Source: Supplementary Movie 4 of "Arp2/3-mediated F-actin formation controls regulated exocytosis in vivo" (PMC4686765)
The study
The authors film secretion in salivary glands of third-instar Drosophila larvae, dissected and cultured ex vivo. The secretory cells hold large granules (3–8 µm across) of mucin cargo, which are released into the gland lumen at the apical membrane. They use fluorescent markers, drugs and RNAi to study the actin cytoskeleton in this process.

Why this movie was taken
It is part of the basic description of F-actin during secretion in glands with no drug or RNAi stated. The glands express Lifeact-GFP (white), which reports F-actin; cargo and membrane are not labelled. Single panel: each frame is a maximum projection of a 3D confocal volume. Scale bar 5 µm. The printed clock runs from 00:00:00 to 00:22:10, read as h:min:s (about 22 min; about 3.3 s per movie frame if evenly spaced). No structures are labelled in the frames. It is not stated whether secretion was induced with hormone in this gland.

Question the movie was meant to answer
How does F-actin change over time at the apical membrane and around individual secretory granules during secretion, and where do any changes occur?

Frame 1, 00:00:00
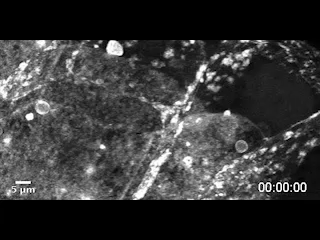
The salivary gland is a tube of large secretory cells around a lumen. Each cell packs sticky mucin "glue" into giant granules that dock at and fuse with its apical membrane. Mucin is viscous and the granules are very large, so emptying them through a narrow fusion pore is mechanically demanding. In this and other exocrine glands, fused granules are known to recruit F-actin, and with myosin II this coat can help squeeze cargo out (PMC10038153, PMC4359923). The movie asks when and where that actin appears, and what happens to the apical cortex meanwhile.

Secretion is probably already under way. Lifeact-GFP outlines a few isolated spheres about 4–5 µm across, within granule size, including one within the dome of F-actin near the centre. That dome is probably apical surface bulging over the lumen, and the dark zone beyond its rim cytoplasm packed with unlabelled granules. The closed rims suggest F-actin shells around whole granules, while neighbouring granules remain invisible, so coating seems to occur one granule at a time. Smaller, solidly bright bodies may be shrunken, late-stage coats, but a single frame cannot order them. The mottled meshwork is probably apical cortex seen face-on, and the thick bright bands are probably actin-rich cell borders. Fusion itself is not reported, because membrane and cargo are unlabelled and the projection flattens depth.

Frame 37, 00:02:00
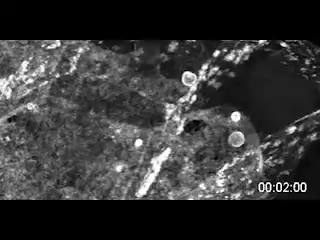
Individual granules now run through an ordered actin cycle. A faint Lifeact-GFP shell appears around a full-sized granule, then brightens as it shrinks and condenses into a compact body. At the dome's edge, a dim shell about 5–6 µm across at 00:01:20 becomes a bright body about 3 µm across by 00:02:00. The shell seen in the dome at the start shrank within 20 s and was gone by about a minute. This supports the earlier guess that small solid bodies are late-stage coats.

Shrinkage suggests cargo leaving through an open pore, probably with actomyosin squeezing, although neither cargo nor myosin is labelled. Brightening probably combines new F-actin assembly with packing of the coat onto less membrane.

Granules start independently: near the upper cell border, a second shell forms after the first has contracted. The thick border actin persists throughout, so the strongest remodelling is local to granules. Actin-poor patches also open in the dome, perhaps cortical thinning or a shift in depth.

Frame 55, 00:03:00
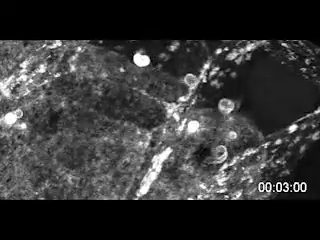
Cortical actin appears to clear locally before a granule acquires its own coat. Three actin-poor patches, in the dome near its border, lower in the dome, and in the cell at the far left, are each followed by a Lifeact-GFP shell in about the same place. This favours local loss of apical F-actin over the depth shift suggested earlier. Probably the cortex is disassembled, or pushed aside by the granule, where fusion occurs; fusion itself remains unseen.

Coating is fast. The dome granule goes from a faint shell at 00:02:20 to a solid, smaller body by 00:02:40, and a granule in the upper cell condenses similarly. The newest dome coat is a bright crescent, hinting that actin may assemble from one side.

Clearance is slower: the granule seen as a shell at 00:02:00 brightens within 10–20 s, then shrinks and dims to a small ring by 00:03:00, suggesting coat disassembly. The shell beside the upper border dims and shrinks only modestly, so pace varies between granules.

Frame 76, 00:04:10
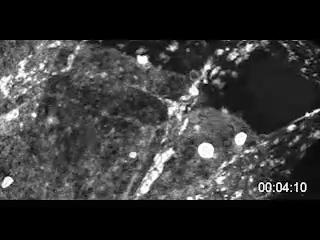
Local loss of cortical actin again comes before granule coating, now most clearly in the lower dome. The actin-poor patch there tightens into a sharp dark hole over about 30 s, and by 00:03:45 a Lifeact-GFP shell encircles it. The hole may be cortex opened at the fusion site, seen face-on, but no marker shows the pore. A dimmer patch near the dome's right edge likewise precedes a large shell there.

The lower-dome coat brightens to a solid disc by 00:04:00 with little loss of diameter, so new F-actin assembly, not just packing, must contribute; shrinkage probably follows once the coat can contract. The right-edge coat brightens and shrinks together.

Older coats are dismantled: the earlier crescent granule condenses within 20 s, then fades by about 00:04:00. The shell beside the upper border is an exception, dimming without collapsing, perhaps losing its coat before expelling cargo. New cycles also start in neighbouring cells, while the thick border actin persists.

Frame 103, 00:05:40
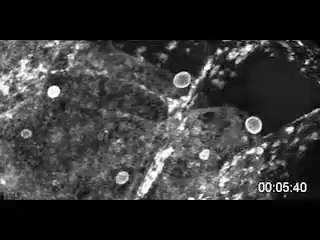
Granule coats recruited earlier now contract and come apart, and new ones assemble independently in several cells. The lower-dome coat, which had brightened at nearly full diameter, shrinks steadily over about 90 s to a small, hollow, dimmer body. That supports assembly first, then contraction, then disassembly. The right-edge coat dwindles to a faint remnant.

One granule on the lower border runs most of the cycle in a minute: a shell by 00:04:25, a bright, teardrop-shaped body at 00:04:40, then a shrinking, fading ring. The tapered end may point to its connection with the apical membrane, but no marker shows this.

Coat onset remains fast. A dim shell in the upper part of the left cell becomes solid and smaller within 30 s, and a barely visible shell at the dome's edge becomes a strong ring in about 15 s. The latter bulges beyond the dome's former outline without an obvious preceding cortical hole, so visible clearing may depend on viewing angle. New dark gaps near the dome's top may be further cortical thinning, although compression smooths this region.

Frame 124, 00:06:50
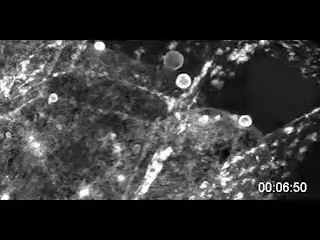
Granules at the dome's rim coat and contract in quick succession, and their geometry supports the dome being apical surface over the lumen, with granule-filled cytoplasm outside it. A faint shell arches outside the rim at 00:05:50, over one of the dark gaps noted last time. It becomes a full ring by 00:06:00, turns solid by 00:06:25 and dwindles by 00:06:50, moving inside the outline as it shrinks. The older rim granule brightens, contracts and is also partly enclosed as the dome advances. The advance could reflect inserted granule membrane or luminal filling.

Pace still differs. Another faint rim shell collapses to a small irregular cluster within about 15 s without a visible bright coat stage, whereas the coat beside the upper border brightens and shrinks slowly. Next to it, a new large, dim shell appears by 00:06:40. The lower-dome coat fades away, completing its disassembly, while border actin persists.

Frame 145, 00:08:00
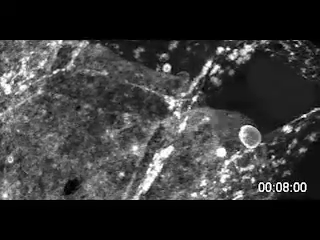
Local cortical clearing again precedes coating, but the delay varies between sites. Of two actin-poor patches near the dome's right border, the lower tightens to a dark hole by 00:07:10, carries a ring larger than the hole at 00:07:15 and a closed shell by 00:07:20, which then becomes solid and shrinks. The larger patch stays open until at least 00:07:35, and irregular bright strands form along its dome side by 00:07:45. By 00:07:55 it holds one of the largest shells, brightest on that same side and closed by 00:08:00. Clearing therefore probably marks a site before actin assembly starts there, and the coat probably spreads over the granule from the apical surface, although some strands might be remnants of the old rim coat. A new hole in the lower left cell has no coat yet.

Coats also end differently. The large shell in the upper cell condenses and shrinks to a small ring. Its neighbour beside the border dims with little collapse, becoming a faint bulge on the advancing apical surface, perhaps because its actin disassembles before its membrane is fully drawn in. The older rim coat opens into a crescent and merges with the dome. Border actin persists.

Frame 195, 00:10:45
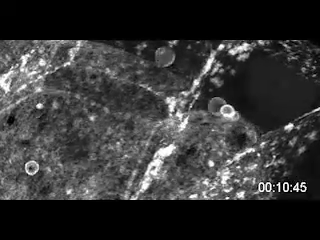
Granules now acquire coats one after another at neighbouring apical sites. At the dome's upper rim, a faint shell bulging out at 00:09:20 contracts to a bright cap by 00:09:40, and a crescent of F-actin spreads beside it by 00:09:50. Two further dim shells appear around 00:10:00, one against the rim and one standing clear of it. The outer one is drawn about 4 µm toward the dome, so that both touch by 00:10:20; by 00:10:45 it is a bright ring, the other has shrunk and faded, and a new large, dim shell sits beside them. Later granules might fuse with already fused ones, but such compound fusion is rare in unperturbed glands (PMC10501449), and separate fusions at a shared hot spot fit equally well without a membrane marker.

The largest coat, at the dome's right border, becomes solid by 00:08:25 and shrinks only slowly for about a minute. It then breaks down within 30 s into irregular strands, fading by 00:10:45. A bigger granule may need longer squeezing before its coat is dismantled. A fresh actin-poor patch beside the remnant could be the next site.

The lower-left hole confirms clearing before coating: it fills dimly by 00:08:25, is bright by 00:08:55 and fades by 00:09:50. In the lower dome, a small dark-centred ring at 00:10:05 is solid by 00:10:20, and a similar ring forms in the left cell by 00:10:45. Border actin persists.

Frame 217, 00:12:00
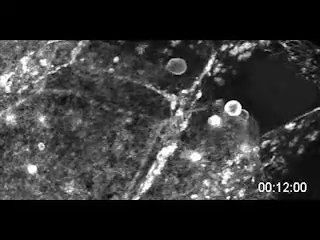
Clearing, coating and contraction now run in sequence at several apical sites at once. In the lower dome, the cortex opens into a sharp hole by 00:11:00. A Lifeact-GFP ring forms around the hole's edge by 00:11:30; its dark centre narrows from about 2.3 µm and is filled by 00:11:45, while the outer width falls only from about 4.5 to 3.9 µm, leaving a compact body by 00:12:00. Actin therefore fills in over the cleared site faster than the whole structure contracts. Upper-dome cortex clears later but passes from open patch to compact body within about 25 s. Since the projection keeps the brightest signal at any depth, these holes indicate low F-actin throughout the imaged volume.

The patch noted beside the old coat does become the next site: a dim shell at 00:11:00 is solid by 00:11:20 and hazy by 00:12:00. That haze probably reflects coat actin dispersing or rejoining the cortex.

The large rim shell behaves differently, brightening strongly yet keeping most of its diameter for a minute. F-actin recruitment alone therefore does not ensure rapid shrinkage; myosin activity, pore opening or cargo resistance may limit it.

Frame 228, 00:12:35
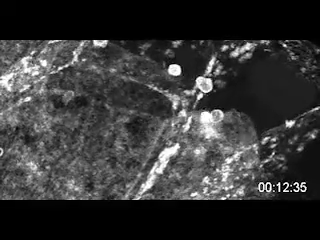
Two neighbouring granules along the actin-rich border acquire coats almost together. At the dome's upper edge, a barely visible arch at 00:12:05 becomes a large, dim shell by 00:12:10, then brightens, shrinks and is nearly solid by 00:12:30. Assembly and contraction therefore overlap within about 25 s. Farther up the border, a faint shell at 00:12:10 becomes a bright, two-lobed coat. This may be two granules overlapping in projection, or one fused to another; without a membrane marker, Lifeact-GFP cannot separate these.

The large rim shell now shrinks while dimming. Its earlier resistance was thus a delay, and coat disassembly can overlap with contraction. The compact body below it loosens into an irregular haze, again suggesting actin dispersing into the cortex. The upper-cell coat instead brightens and shrinks together.

In the left cell, older compact coats fade, while actin-poor patches deepen and a faint shell appears beside one, consistent with clearing before coating.

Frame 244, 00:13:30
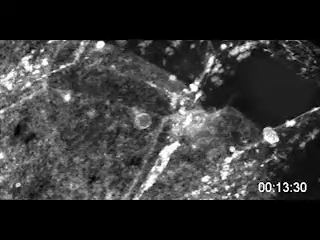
Two granules along the upper border now complete contraction and are drawn onto the apical surface. The upper coat shrinks from a solid disc to a small ring by 00:13:10, while the two-lobed coat turns solid by 00:12:50 and collapses to a small cluster by 00:13:30. Both end at the edge of the upper cell's F-actin sheet, which has advanced to meet them. Their membrane may join the apical surface, or stay crumpled against it, as other work in this gland reports (PMC10501449); Lifeact-GFP cannot tell these apart.

Clearing again predicts the next coat. In the large left cell, the cortex darkens to a sharp hole by 00:13:10, and a closed, dim shell stands there by 00:13:30. The earlier shell beside a patch in that cell condenses within 10 s, then shrinks. Fresh holes at the far left may become future sites.

On the dome's right border, a granule coats within about 10 s and is bright and smaller by 00:13:30. Meanwhile the rim shell disappears, and its compact neighbour spreads into haze, probably returning actin to the cortex.

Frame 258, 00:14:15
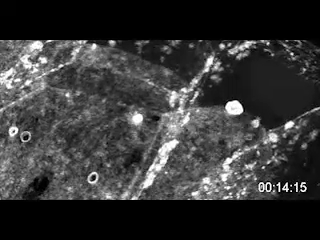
Three sites in the large left cell now support the clearing-then-coating order. The two far-left holes flagged last time, and another lower in the cell, each acquire a sharp Lifeact-GFP ring between about 00:13:50 and 00:14:10. Their centres stay dark even in projection, so F-actin may encircle the opening as a collar before closing over the granule, or the rest of the coat may lie below the imaged depth. The largest lower-left gap widens without a coat, so clearing does not immediately trigger assembly.

On the dome's rim, a faint peak precedes a large, dim shell that is joined to the apical surface by a short shoulder at 00:13:45, possibly its neck. It brightens to a nearly solid body by 00:14:10, losing roughly a quarter of its diameter as coat assembly and contraction overlap. A smaller neighbour coats and condenses within 15 s.

The left cell's earlier shell becomes solid within 20 s, while the coat on the dome's right border shrinks and fades. The dome's actin haze evens out, consistent with dispersal into the cortex.

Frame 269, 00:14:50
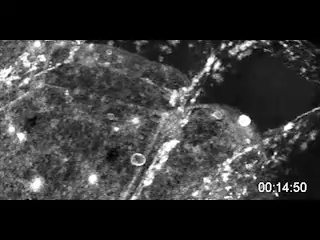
The large left cell now coats its widest cleared site, so the gap that had stayed uncoated was a delayed step rather than a failure. This lower-left patch tightens to a sharp hole with a partial rim by 00:14:40, holds a hazy Lifeact-GFP disc at 00:14:45 and is a compact, bright body by 00:14:50. Assembly is therefore abrupt once it starts. The narrowing before full coating may be a contracting actin collar or cortex regrowing inward.

The three dark-centred rings close into smaller, solid bodies by about 00:14:30, favouring the collar-then-closure idea, although coat moving into the imaged depth could look similar. Beside the thick border, another actin-poor patch acquires a thin, closed shell by 00:14:40, while new patches darken nearby and at the far left.

The large dome-rim coat stays bright as it contracts, and the apical surface advances around it, consistent with membrane being drawn in. Its smaller neighbour fades into cortical haze, while a small shell appearing at 00:14:20 shrinks.

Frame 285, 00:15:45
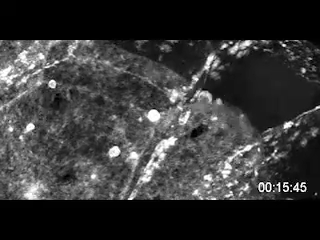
The left cell now repeats the collar-then-closure sequence at two of its cleared sites. Beside the thick border, the actin-poor patch tightens by 00:15:20, gains a Lifeact-GFP ring by 00:15:30 and fills to a solid body by 00:15:45, with little loss of outer width while its dark centre closes. The far-left patch follows the same course about 10 s earlier. Inward actin growth probably contributes, though coat rising into the imaged depth could look similar.

A third site shows how long clearing can last before coating. Near the upper border, a small hole had stayed open for about a minute; it fades after 00:14:45, and a large, dim shell appears over it by 00:15:00. Other work in this gland finds Lifeact first on a granule about 50 s after fusion (PMC10501449), so such a hole may already mark a fused granule, though fusion is unseen here. The shell develops a small point, perhaps a neck, becomes solid by 00:15:20, then barely shrinks, so full coating again precedes slow contraction.

The older border coat contracts into strand-like haze, as if its actin is dispersing into the cortex. On the dome's rim, the large coat fades away as two neighbouring granules bulge out in succession. The first contracts by 00:15:30; the second gains a crescent by 00:15:45. A dome hole stays uncoated.

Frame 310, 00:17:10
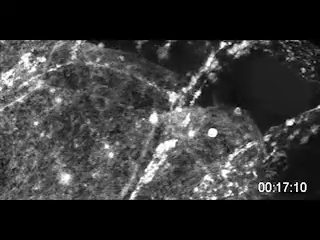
The dome's remaining cleared site now completes the whole actin cycle, so its lack of a coat was only a delay. By 00:16:00 a Lifeact-GFP ring encloses the actin-free hole; it thickens and narrows by 00:16:10, is solid by 00:16:25 and dwindles to a small, still bright body by 00:17:10. Inward thickening while the outer edge shrinks suggests that coat assembly and contraction overlap.

Clearing is not always visible as a hole. A second dome granule appears as a thin, dim shell at 00:16:40 after only slight dimming of the cortex, brightens at almost constant diameter, about 3.7 µm, until 00:16:55, then shrinks, so here assembly leads contraction.

In the left cell, the upper patch gains a shell by 00:16:00 that condenses within 10 s and later fades. The lower patch instead loses its darkness first and becomes a hazy bright body by 00:16:55, perhaps a deeper coat. The large border coat contracts far more slowly. The rim coat condenses, then disperses into haze as the apical surface smooths over, perhaps absorbing its membrane.

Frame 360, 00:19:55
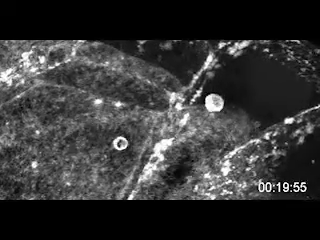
Granules on the dome and in the large left cell continue the cycle, with clearing again preceding some coats. Of two left-cell cortical holes sharp by 00:19:30, one becomes a compact, F-actin-rich body by 00:19:55. The other carries a thick, dark-centred ring, matching the collar-then-closure pattern.

Coats on the dome form from the apical side. From about 00:17:10, F-actin rises from the rim as a faint arc that becomes a cup under an otherwise invisible sphere by 00:17:35; it flattens back by about 00:18:10 without closing into a shell, so perhaps not every coat is completed. Next to it, an actin-poor patch at 00:18:05 is followed by a large, thin shell at 00:18:30. Its coat is thickest toward the dome, and by 00:19:00 it is a solid, much smaller body drawn inward on that side, as expected if contraction pulls the granule toward its fusion site. It has dispersed by 00:19:30; a new rim granule is heavily coated by 00:19:55.

Along the left cell's upper edge, two neighbouring granules coat and condense in succession, ending as small spots on a now smoother apical edge. A broad actin-poor zone deepens in the lower dome; without a coat, it could be cortical clearing or apical surface leaving the imaged volume.

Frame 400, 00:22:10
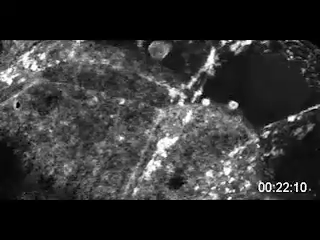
Granules along the dome's rim coat and contract in close succession to the end. The heavily coated rim granule becomes solid and shrinks, with a small actin spot on its dome side, possibly its neck. By 00:21:00 a second coated granule touches it, and condenses as the first fades. Farther along, a large, dim shell at 00:21:00 is bright and much smaller by 00:21:25, while another faint shell of 00:21:45 has probably contracted to the small ring at 00:22:10. Sequential fusion and a shared hot spot remain indistinguishable.

The left cell's dark-centred ring closes into a compact body by 00:20:20, then disperses. A far-left hole tightens and gains a partial rim by 00:22:10, probably an early collar.

The broad lower-dome gap mostly refills with actin meshwork without a visible coat. It was therefore probably surface moving in depth, or cortical thinning that recovered, so not every actin-poor area marks a fusion site. Border actin persists as a large, dim shell appears in the upper cell.

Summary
Larval salivary gland cells release mucin from giant granules at the apical membrane, and this gland coats granules largely one at a time within a persistent actin network. At many sites the apical cortex first loses F-actin locally, as in the lower dome before 00:03:45. A Lifeact-GFP shell then forms around a full-sized granule, brightens within roughly 10–30 s, contracts and fades, usually within one to two minutes. The lower-dome coat brightened by 00:04:00, had shrunk by 00:05:40 and was gone by 00:06:50. Shrinkage probably reflects cargo expulsion, since fused granules in exocrine glands are known to recruit contractile actomyosin, but cargo, membrane and myosin are unlabelled here. Cycles started independently in several cells and continued to 00:22:10, when a large, dim shell was still present in the upper cell. Contracting granules at the dome's rim were drawn onto the apical surface; whether their membrane is inserted or stays crumpled, as reported in this gland (PMC10501449), is not shown. Thick border actin persisted throughout.

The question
The movie answers most of this clearly for F-actin, but only partly for its link to secretion. Apical F-actin falls in small patches rather than across the cell, and many patches then acquire coats: the lower dome at about 00:03:45 and 00:11:30, and the left cell from 00:13:50 to 00:15:00. One left-cell hole stayed open for about a minute before its shell at 00:15:00. Around individual granules, F-actin goes from thin shell to dense coat to shrinking body to dispersal (00:05:40, 00:12:00, 00:14:50). Some coats start on the apical side (00:07:55, 00:18:30). Some had no clear preceding hole (00:05:40, 00:16:40), and the broad lower-dome gap of 00:19:55 mostly refilled without one coat. Fusion, pore opening and cargo release are not shown, and depth changes could mimic some clearing.

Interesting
1. Coating and shrinkage can separate. The rim granule at 00:12:00 stayed large for about a minute despite a strong coat. Myosin activation, pore width or cargo resistance may limit contraction. Confidence in the delay is high, in its cause low. Imaging Lifeact with tagged myosin II and labelled cargo, with or without a ROCK inhibitor, would test this.

2. Some coats begin as dark-centred rings that close inward (00:11:30–00:11:45, 00:13:50–00:14:30, 00:15:20–00:15:45), and granules seen from the side gain crescents facing the apical surface (00:07:55, 00:17:35). Actin probably assembles from the fusion site around the granule; the study's surface reconstruction of a single granule shows the same order. Confidence is moderate, because coats rising into the imaged depth would look similar face-on. Fast volumetric imaging with a membrane marker, plus formin or Arp2/3 knockdown, could decide what drives it.

3. Granules at the dome's rim coat in touching pairs and close succession (00:10:20, 00:21:00). This could be fusion onto already fused granules, or a shared apical hot spot. Compound fusion is rare in unperturbed glands (PMC10501449), which favours the second. Confidence in the clustering is moderate, in either mechanism low. Spatial statistics against random timing, and a luminal dye showing whether granules connect, would separate them.

